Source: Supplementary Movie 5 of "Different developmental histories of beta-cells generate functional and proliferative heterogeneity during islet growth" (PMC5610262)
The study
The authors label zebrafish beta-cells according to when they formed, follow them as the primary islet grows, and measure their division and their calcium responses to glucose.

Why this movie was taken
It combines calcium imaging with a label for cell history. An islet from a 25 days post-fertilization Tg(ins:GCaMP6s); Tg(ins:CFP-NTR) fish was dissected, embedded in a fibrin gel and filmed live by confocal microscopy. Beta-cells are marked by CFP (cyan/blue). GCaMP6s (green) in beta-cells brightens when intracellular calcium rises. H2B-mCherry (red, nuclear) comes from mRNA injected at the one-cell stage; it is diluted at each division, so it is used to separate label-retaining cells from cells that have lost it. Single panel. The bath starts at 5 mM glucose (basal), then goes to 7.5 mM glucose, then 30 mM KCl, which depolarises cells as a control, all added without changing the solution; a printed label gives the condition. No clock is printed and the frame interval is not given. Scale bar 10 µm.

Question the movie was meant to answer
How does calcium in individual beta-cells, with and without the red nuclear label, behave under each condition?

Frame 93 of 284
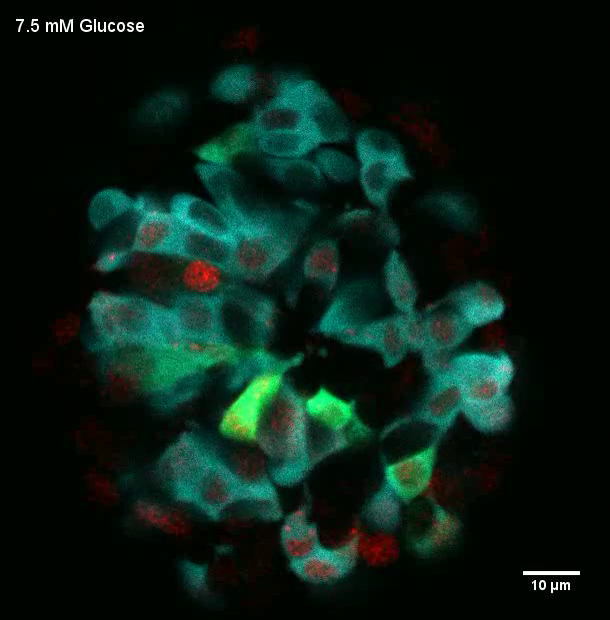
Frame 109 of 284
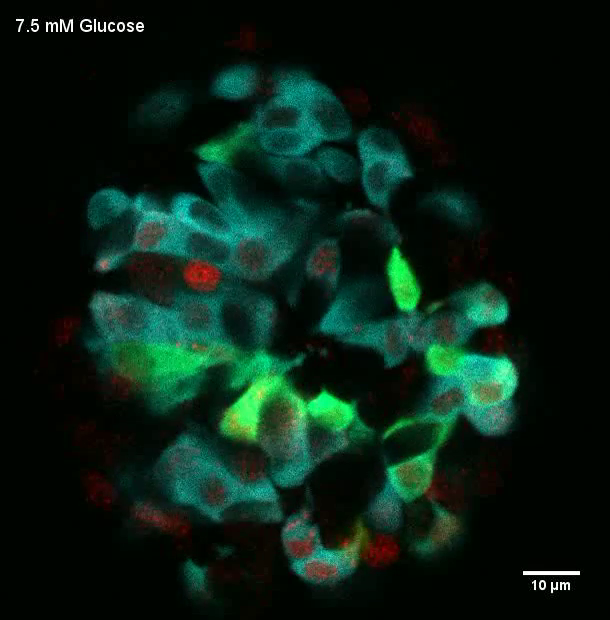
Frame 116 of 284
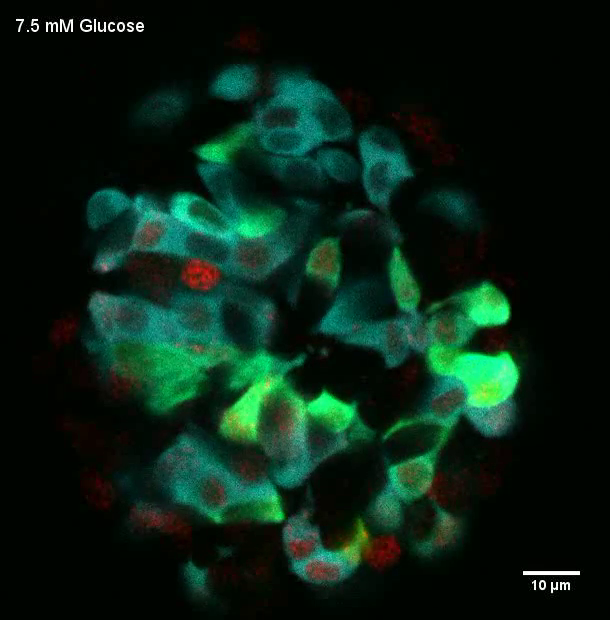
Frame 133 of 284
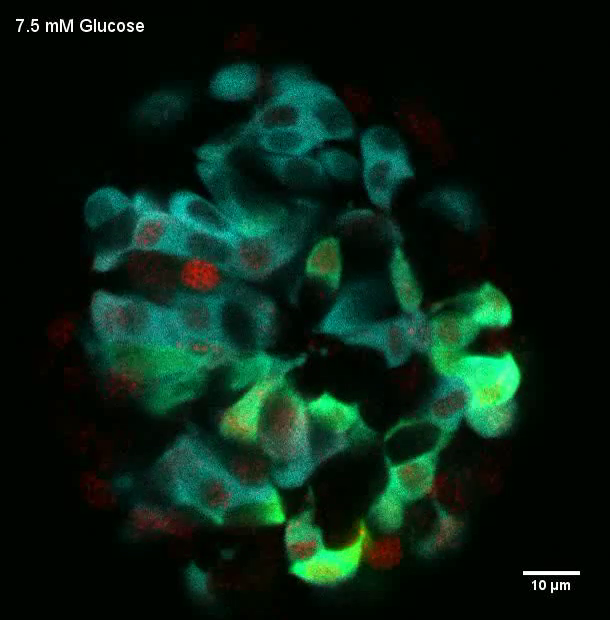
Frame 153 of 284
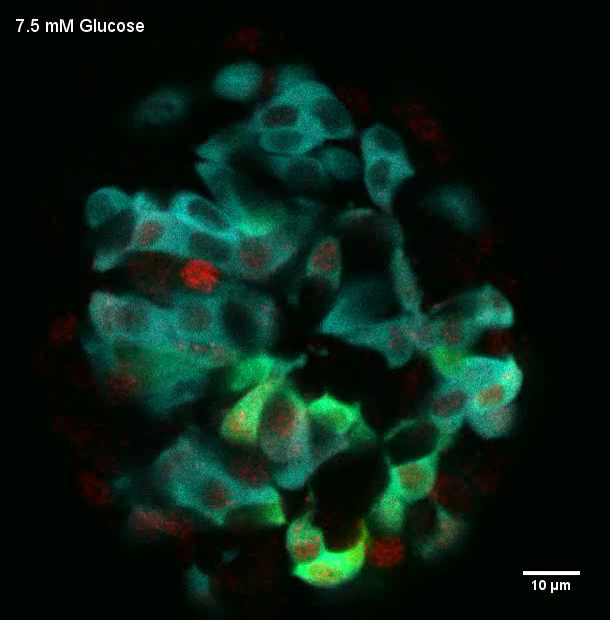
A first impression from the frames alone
Glucose and KCl responses look complementary: several strong glucose responders are among the weakest KCl responders. Frames: several cells with high GCaMP6s in 7.5 mM glucose stay CFP-tinged or dim through frames 275-284 in KCl. Cells silent in glucose become among the brightest. Each weak KCl responder had already shown a larger rise in glucose, so low sensor expression or missing calcium entry cannot explain it, which corrects part of notes 16-17. Established: KCl should depolarise all beta-cells regardless of metabolism. Inference: long glucose activity may leave calcium channels inactivated, calcium extrusion raised or potassium conductance high, so the 'control' stimulus is history-dependent. Alternatively, two beta-cell states may differ in glucose sensing and calcium-channel reserve. The lower labelled pair, the wedge cell and the third gap responder respond to both stimuli, so the pattern is not absolute. Uneven access of glucose and potassium from opposite sides could imitate it.

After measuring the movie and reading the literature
Glucose-silent beta-cells often rise more in potassium
In this one zebrafish islet every cell counted as reacting to sugar also reacted to the potassium control, but as a group about a third less than the sugar-silent cells, for reasons the movie cannot settle.

The tests that would decide the cause, potassium on islets never given glucose or after rest, and a dye to show access, do not exist in these movies. So mechanism is untested.

Beta-cells raise calcium in glucose when metabolism closes potassium channels; KCl should bypass that step. The first reader saw strong glucose cells look weak in KCl, and the reverse. I measured 52 cells after drift correction and removal of the cyan label from green.

The strong form fails. Across cells there is no graded trade-off (rho -0.07 to -0.22, none significant). Among 25 responders, larger glucose responses go with larger KCl responses (rho 0.77), and all 25 rise in KCl. Only 4 of 17 strong responders are in the bottom KCl quartile, and 4 are in the top. Of the named cells, #38 and #39 are small in both stimuli, #17 has no deficit, and the flank pair #45/#46 was still rising at the end. One strong responder, #18, is second brightest in KCl.

A weaker form holds in this islet. Responders rise less than silent cells: 71 vs 101, p=0.017; relative to CFP 0.89 vs 1.31, p=0.002. 18 of 21 responders with a silent neighbour fall below it; the difference survives position strata and restriction to plateaued cells. Against it: the raw difference is lost when discs are jittered, 10 of 25 responders but 3 of 26 silent cells were still rising, and GCaMP expression is not measured.

Other movies do not settle it. Movie 3 agrees (12 silent vs 52 responders), but there position is confounded. Movie 2 agrees at one cut-off and not significantly at others. Movies 1 and 4 have one usable silent cell each, both weaker than responders.

For cause, cell state fits a step rather than a gradient, but the difference does not follow the H2B label. Glucose history gets a weak duty trend, no relation to time since activity, and a positive correlation of total activity with KCl peak. Incomplete recording and unmixed KCl remain real rivals.

The paper plots ingredients: Fig. 4a has a responder with no KCl step beside a silent cell with a large one; Fig. 5e scales each cell to its own maximum; Fig. 3a shows a responder peaking in KCl. Supp. Fig. 20 was not viewed. Cells without a KCl rise were discarded. A zebrafish study that I opened normalises glucose responses to KCl. The useful result is a modest caution about that control, from one islet.

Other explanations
1. Truncation and unmixed KCl access (~25%): KCl was added without changing the solution and only ~33 KCl frames are shown. For: responders are over-represented among cells still rising (10/25 vs 3/26). Against: plateaued cells differ (16 vs 22, p=0.035); responders start no later (10% rise at median 2 vs 6 frames after f250), though ongoing activity in some can mimic an early start. 2. Sensor expression or focus (~20%): for: weakest named cells are small in both stimuli, rho 0.77 within responders. Against: the step persists after CFP normalisation, but CFP is a separate transgene and an imperfect control. 3. Opposed position gradients of access (~5%): in this islet KCl peak has no trend in x or y (p=0.49, 0.39); but in Movie 3 it does, and KCl peak is spatially clustered here (Moran 0.23, p=0.015). 4. Cyan bleed-through: not supported, stable for k=0.9-1.13. 5. Display saturation: few cells; unlikely. 6. Choice of striking examples by eye: accounts for the 'complementary' impression.

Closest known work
Nearest opened: PMC5610262 (source): same islet and example traces, glucose-silent cells respond to KCl; it does not compare KCl amplitudes. PMC6546968 (opened by search words): zebrafish islets, 30 mM KCl treated as maximum excitability and used to normalise glucose responses; K-ATP gain-of-function islets lose glucose and keep KCl responses. Same sensor and stimulus, islet-level summaries, no split by responder. PMC9506623 and PMC4052007, opened by search words: first-responder cells and loss of responding cells; K+ passages gave only recipes. Not opened, abstract opening only: PMC5845110 (calcium channels in maturing rat beta-cells), PMC4180459 (calcium removal in db/db beta-cells). Left as new: a per-cell count in one islet that responders rise less in KCl than silent neighbours (18 of 21). 8 searches of titles and abstracts found no such comparison, which does not show that none exists.

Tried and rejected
Full-resolution registration gave no output; repeated at half resolution. Graded negative correlation: not found. Position gradient as sole cause in this islet: not supported. Time since last activity: no relation. H2B label as cause: not supported. First batch on other movies lost its printout; saved traces analysed in a check, Movie 4 in a check. ROIs there are automatic nuclear rings without expression normalisation. Not run: naive-islet KCl, rest, perfusion tracer (no such data); position-corrected test in Movie 3 (calls used up).

